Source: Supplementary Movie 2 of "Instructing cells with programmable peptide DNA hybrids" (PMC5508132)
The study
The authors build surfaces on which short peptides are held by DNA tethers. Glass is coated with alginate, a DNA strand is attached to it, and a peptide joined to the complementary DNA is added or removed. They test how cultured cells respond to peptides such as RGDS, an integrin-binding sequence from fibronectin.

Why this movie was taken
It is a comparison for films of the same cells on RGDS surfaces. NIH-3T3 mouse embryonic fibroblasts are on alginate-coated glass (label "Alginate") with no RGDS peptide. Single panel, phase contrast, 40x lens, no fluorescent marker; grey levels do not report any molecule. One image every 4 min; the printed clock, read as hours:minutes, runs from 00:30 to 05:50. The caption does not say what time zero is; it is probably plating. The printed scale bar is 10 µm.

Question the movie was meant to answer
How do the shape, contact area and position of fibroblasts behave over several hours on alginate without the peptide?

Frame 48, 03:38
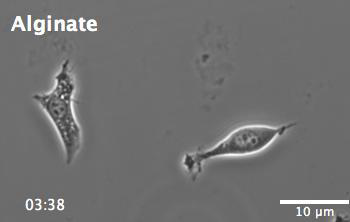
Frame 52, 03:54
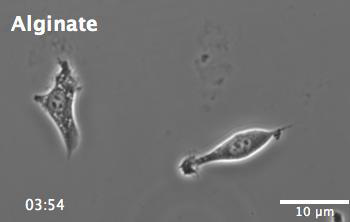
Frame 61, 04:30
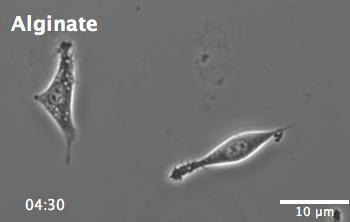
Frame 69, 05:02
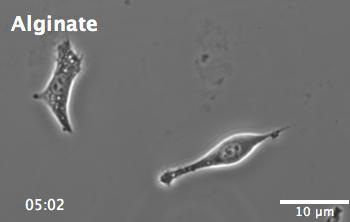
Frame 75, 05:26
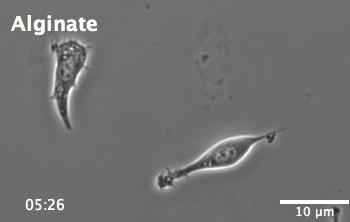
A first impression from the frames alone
The retracted tail grows backward again, to about where the lower tip had long been anchored. Seen: the lower tip sits near one substrate position in sampled frames from about 01:58 to 03:22, retracts forward until 04:06, then a thin tail lengthens rearward until about 04:34 and ends close to that old position, later with a small dark end. Meanwhile the front holds or gains ground. Known: a passive tail can be stretched or left behind, but its visible tip should not move backward over the substrate. Inference: either actin extends along the cell's own abandoned track, perhaps guided by deposited matrix, or cytoplasm refills a strand that stayed attached but was too thin to see. The return to the old site would be a form of local memory.

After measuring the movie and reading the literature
Thinned fibroblast tail darkens again along old path
In one crawling fibroblast, a thin tail faded from view and then reappeared over 20 minutes along nearly the same line to nearly the same end point before it let go; cell material refilling a strand that stayed attached is the likeliest explanation, but the movie cannot prove it.

The decisive tests, a membrane label through the blank interval and fibronectin staining or depletion, cannot be run here, so cause is untested. The observation itself stands, as 1 event in 1 tail of 1 cell.

A 3T3 fibroblast on plain alginate moves up the field and trails a tail. Its end lies at row 166-169 in frames 42-46, then withdraws to row 146-147 (frames 55-57), lengthens rearward to row 167 by frame 62, holds at rows 159-164, and releases to row 156 and then 132 in frames 68-69. It does not return in the remaining 12 frames. Drift is below 2 px and no frames repeat.

At full resolution the tail did not simply shorten. The thick part withdrew while a thin strand stayed near the old line and paled: about 22, 17, 10, 4.5 and 0.7 grey levels darker than background by frame 55, then 1.3, 2.6, 5.2 and 17.7 by frame 59. The old end is blank in frames 55-59. Compression hides anything fainter than about one grey level, and similar faint patterns occur in empty background, so a gap is neither proved nor excluded.

I favour refilling of a strand that stayed attached (about 60%). Besides the paling in place, 1 of 2 closely examined cells in Supplementary Movie 5, after RGDS removal, shows a pale but visible strand darkening again. Several measurements go the other way. The main tail reappears as an advancing dark tip. In Movie 5 the outer tail later drops to background (frames 276-280 and 296) and returns in a saw-tooth, which fits active tip extension. Two other thin strands thinned without refilling. Another process of the same cell shrinks and projects again in place. New protrusion therefore keeps about 28%. An earlier paling of the same tail end, frames 38-42, fits either account.

Matrix guidance is possible, since cells on alginate show fibronectin at 24 h, but untested. 'Memory' cannot be judged from one return. Movie 4, the other alginate movie, was only sampled sparsely at lower magnification.

The source text and figures seen report number, area and protein levels, not tails. The nearest paper opened shows daughter cells respreading along retraction fibres after mitosis (PMC7614879); matrix footprints (PMC8257581) and anchored fibroblast tubules (PMC10431708) are also known. What is left is one interphase example of a known kind. The printed scale bar seems too small for these cells, so distances are in pixels.

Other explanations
1) True new (actin-driven) protrusion rearward, perhaps along deposited matrix or membrane, about 28%. For: blank old end for five frames, advancing dark tip at about 1 px/min, saw-tooth tip extensions to nearly one end point in Movie 5, in-place shrinking and projecting of the left process of the same cell (f64-69), fibronectin fibrils under cells on alginate at 24 h (Supplementary Fig. 5). Against: strand seen paling in place just before; visible re-darkening strand in Movie 5. Guidance by matrix is untested. 2) New protrusion at the old place by cell geometry or chance, about 8%. For: tail axis is fixed, and one event gives no statistics. Against: end distance also matches to 3 px. 3) Artefact (drift, focus, halo, compression) as the whole account, about 4%. Drift is far too small and contrast changes exceed 15 grey levels, but compression may create the apparent gap.

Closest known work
Nearest, opened at matched passages: PMC7614879. Retraction fibres that stay attached in mitotic rounding act as a physical memory, and daughter cells respread along them. Same: return along persisting strands to old sites. Differs: mitosis and MCF10A epithelial cells, not the rear of an interphase fibroblast still moving forward. PMC8257581 (opened at passages): MDCK cells leave fibronectin and laminin footprints that bias them back to visited areas; whole-cell reversals, not a tail. PMC10431708 (opened at passages): migrating fibroblasts leave anchored membrane tubules from retraction fibres that cancer cells follow; not refilled by the maker. PMC10881163 (search opening only): abrupt retraction of a narrow trailing edge in fibroblasts. What is left as new is only one example of an interphase tail fading and reappearing; no such paper was found in six title-and-abstract searches.

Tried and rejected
Drift and repeated frames as the cause (rejected). Proof of a sub-visible strand in f55-58 by profiles and 8x8 block scores: inconclusive, since the same score recurs after the final release and in 6-20% of background blocks; the same profiles do detect the visible strand in f50-54 and f58-59. Spindle cell as a second case: trailing fibre persists, no cycle in sampled frames. Second Movie 5 cell and Movie 1 side process: thin without refilling. Earlier f38-42 episode as support: withdrawn as ambiguous. Claim that the Movie 5 strand never disappears: withdrawn, since its outer part reads about zero at f276-280 and its end at f296. Automatic front tracking: unusable from f57. Fibronectin, membrane and actin tests: not possible with these data.

